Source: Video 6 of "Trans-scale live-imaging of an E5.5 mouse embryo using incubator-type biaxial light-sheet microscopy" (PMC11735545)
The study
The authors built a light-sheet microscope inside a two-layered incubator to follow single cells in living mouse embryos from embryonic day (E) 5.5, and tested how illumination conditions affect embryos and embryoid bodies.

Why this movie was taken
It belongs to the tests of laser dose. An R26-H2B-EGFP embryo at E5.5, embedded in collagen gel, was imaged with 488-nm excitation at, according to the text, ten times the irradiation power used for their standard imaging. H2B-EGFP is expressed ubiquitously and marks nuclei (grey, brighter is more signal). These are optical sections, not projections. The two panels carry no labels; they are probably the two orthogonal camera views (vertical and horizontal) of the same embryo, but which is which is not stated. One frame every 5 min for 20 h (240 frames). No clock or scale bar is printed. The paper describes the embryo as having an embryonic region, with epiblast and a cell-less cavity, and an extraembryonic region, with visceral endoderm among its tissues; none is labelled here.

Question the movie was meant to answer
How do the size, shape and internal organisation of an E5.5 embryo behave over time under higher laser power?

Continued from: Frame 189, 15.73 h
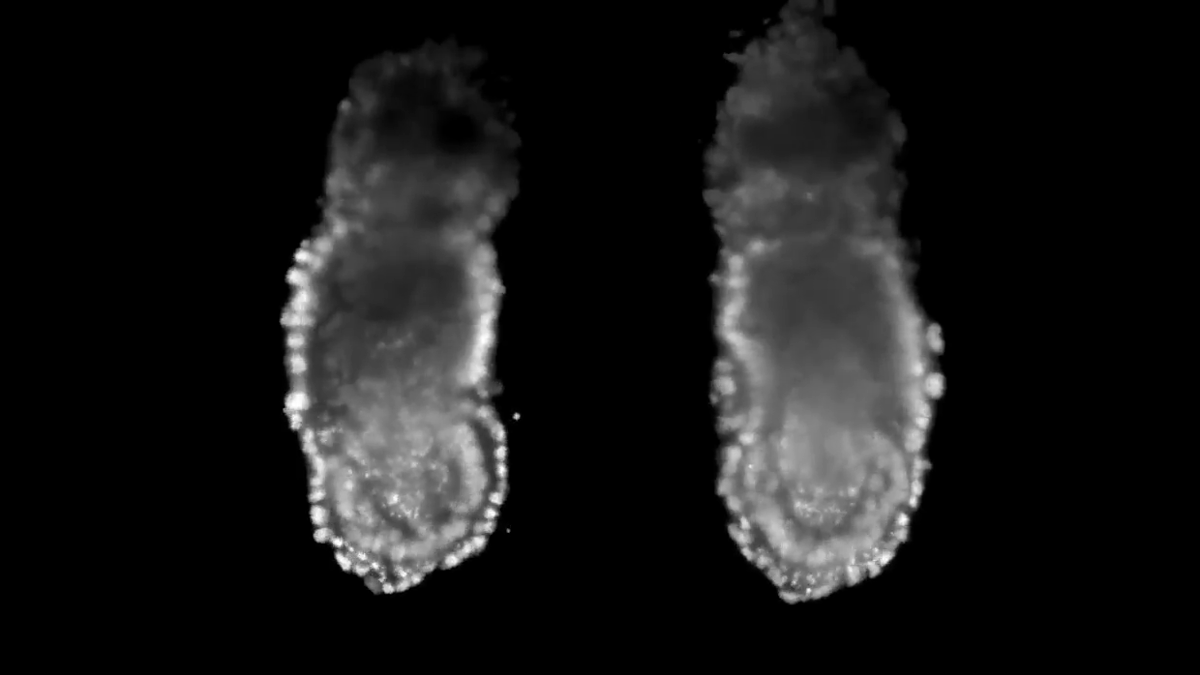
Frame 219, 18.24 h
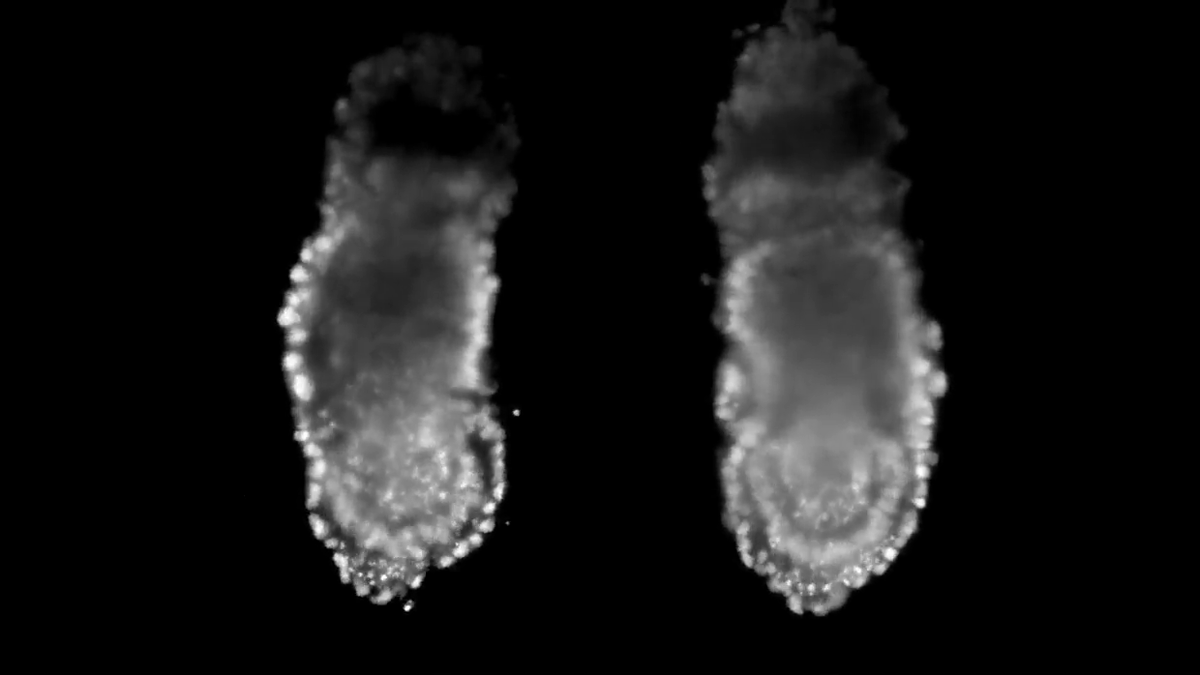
The epiblast's recovery proves temporary again. Its smooth cup is clearest at about 16.15 h; by 16.99 h one view has lost most of the lumen, and by 18.24 h that wall is a grainy crowd of nuclei and specks. The other view keeps a curved layer around a narrow lumen, so any resealing was at best regional. Bright fragments line the epiblast's basal edge on the gap side at about 16.99 to 17.15 h, so some dying cells or chromatin may leave basally as well as into the cavity. Section drift remains a strong alternative for the changing lumen. The dark gap beneath the flanking visceral endoderm shortens as nuclei spread irregularly into it, which argues against steady detachment.

Distal visceral endoderm bulges further and fills with bright specks, while the epiblast beneath barely advances. The tip is therefore lengthening through swollen, debris-laden endoderm rather than embryo growth. A rounded body bulges from the tip at 16.49 h and lies free by 16.99 h, so the endoderm is probably shedding a cell.

In extraembryonic endoderm one nucleus divides: a bright ring at 16.40 h, a compact mass by 16.57 h, then a smaller body that swells into an ordinary nucleus by about 17.4 h. Its sister presumably lies outside the section. Within the ectoplacental cone, two dark pockets merge into one broad space by 17.41 h.

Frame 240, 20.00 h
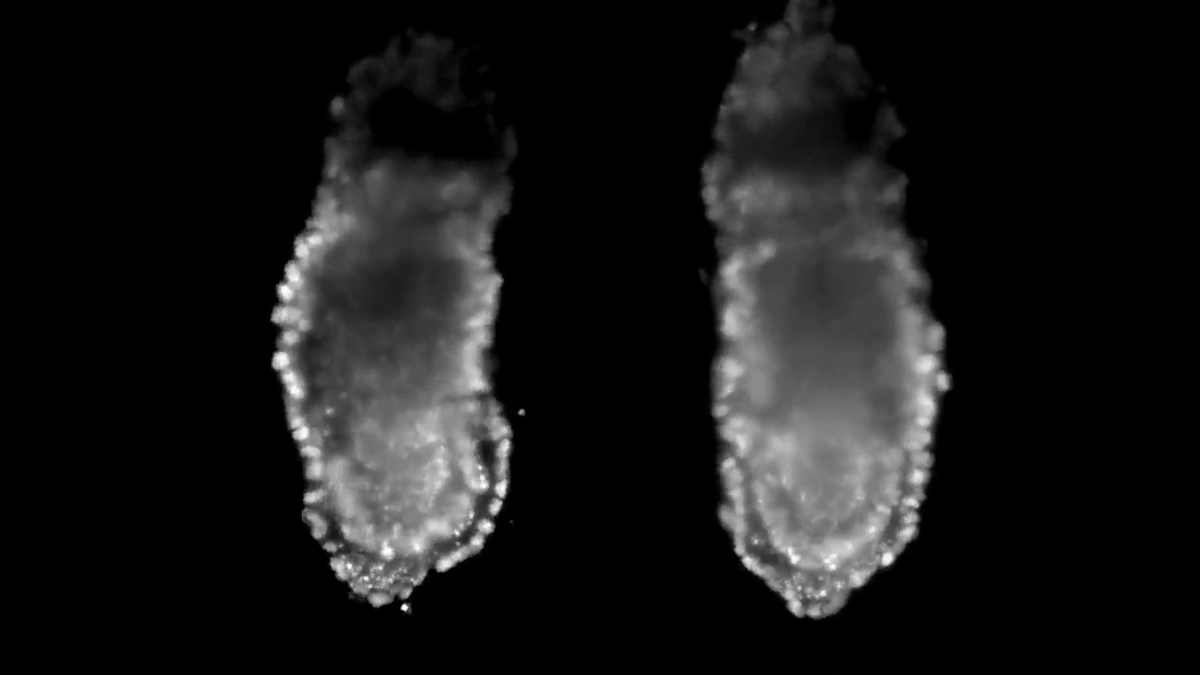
The epiblast ends the movie as a closed-looking cup again, but one still carrying dead cells. In the view that had lost its wall, nuclei realign from about 19.08 h into a smoother layer by 20.00 h. The other view meanwhile blurs its narrow lumen, so the cycles I described may be largely regional differences or section shifts rather than whole-embryo leakage and resealing.

Bright fragments reappear along the epiblast's basal edge, facing the visceral endoderm, on one flank from about 19.25 h and near the distal tip in both views by 20.00 h, while many cavity specks fade. Some dying cells may be leaving basally, or neighbours may be carrying engulfed chromatin there; either could feed the debris in distal endoderm. That endoderm stays speckled, but its tip hardly advances.

Over 20 h the outer form survives and the embryo's outline in section gains only about a fifth, mostly by widening. In the study's standard-power E5.5 movie the outline more than doubles in 15 h and the epiblast cavity remains visible throughout. That contrast makes light damage the best explanation for the early cell death and poor growth, although one embryo per condition cannot exclude a difference in culture or starting health.

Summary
In the E5.5 egg cylinder, an epiblast epithelium surrounds a lumen inside a visceral endoderm layer that nourishes and, in other studies, patterns it. At 0 h the epiblast cup is orderly and its cavity clear. By 0.84–1.67 h the cavity is filling with nuclei and condensed chromatin, and by 4.10 h bright fragments form a central mass, best explained by apoptotic cells shed inward. The visceral endoderm persists and keeps dividing: ring, plate or paired figures appear in it at about 5.2–5.6, 7.4, 9.3, 14.8 and 16.4 h. Surviving epiblast rebuilds a curved wall from about 6.78 h, clear by 8.45–10.71 h. Later disorder (13.22 and 18.24 h) and renewed order (15.73 and 20.00 h) may partly reflect section shifts. Cavity debris peaks at about 5–8 h and then thins, through clearance and perhaps some bleaching, while specks gather in distal endoderm from about 9.7 h. That endoderm bulges into a pointed tip, and a dark gap separates parts of it from the epiblast.

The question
The embryo grows little. Its outline in section gains about a fifth in 20 h, against more than a doubling in 15 h in the standard-power E5.5 movie (Video 4). The extraembryonic part widens by about 30% by 13 h and then holds. The distal tip advances within 2 h, retracts until about 8 h and advances again to about 17 h; much of the late advance is thickened endoderm. Widening could be cell division, swelling or flattening. The cylinder loses its proximal constriction and gains a pointed tip. Internally, the open cavity is lost by 4.10 h and a debris-containing cup returns by 8.45 h, whereas at standard power the cavity remains visible. Light damage is therefore the best explanation, and the authors label the matching projection (Video 5) as damaged by the laser. Single embryos and sections cannot give volume, cell number or confirmed death.

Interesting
1. Epiblast re-forms an epithelium after extensive apparent death. Survivors may repolarise on their basement membrane, which cues the first epiblast rosette and lumen (PMC3991392). I am fairly confident of the recovery, less so of the mechanism. Track nuclei in full volumes with a membrane reporter and caspase-3 sensor, then stain for ZO-1 and podocalyxin, at both powers.

2. Distal visceral endoderm gathers specks from about 9.7 h and is visibly thickened at 15.73–20.00 h. It may be engulfing epiblast remains, or dying itself; stalled migration of the distal signalling cells could also contribute. I am confident of the accumulation but not its source. Label epiblast alone with a photoconvertible histone, and follow a Hex or Cer1 reporter.

3. A dark space opens inside the probable ectoplacental cone: a dim pocket at about 12 h, discrete in both views by 15.73 h, and one broad space by 17.41 h. Tissue beyond it stays brighter, and the projection shows a dark band there too, so light loss alone is unlikely. It could be a fluid cavity, cell loss or trophoblast rearrangement. Confidence is good for the space, low for its cause. Test with a fluid-phase dye, death markers and cleared, fixed volumes.

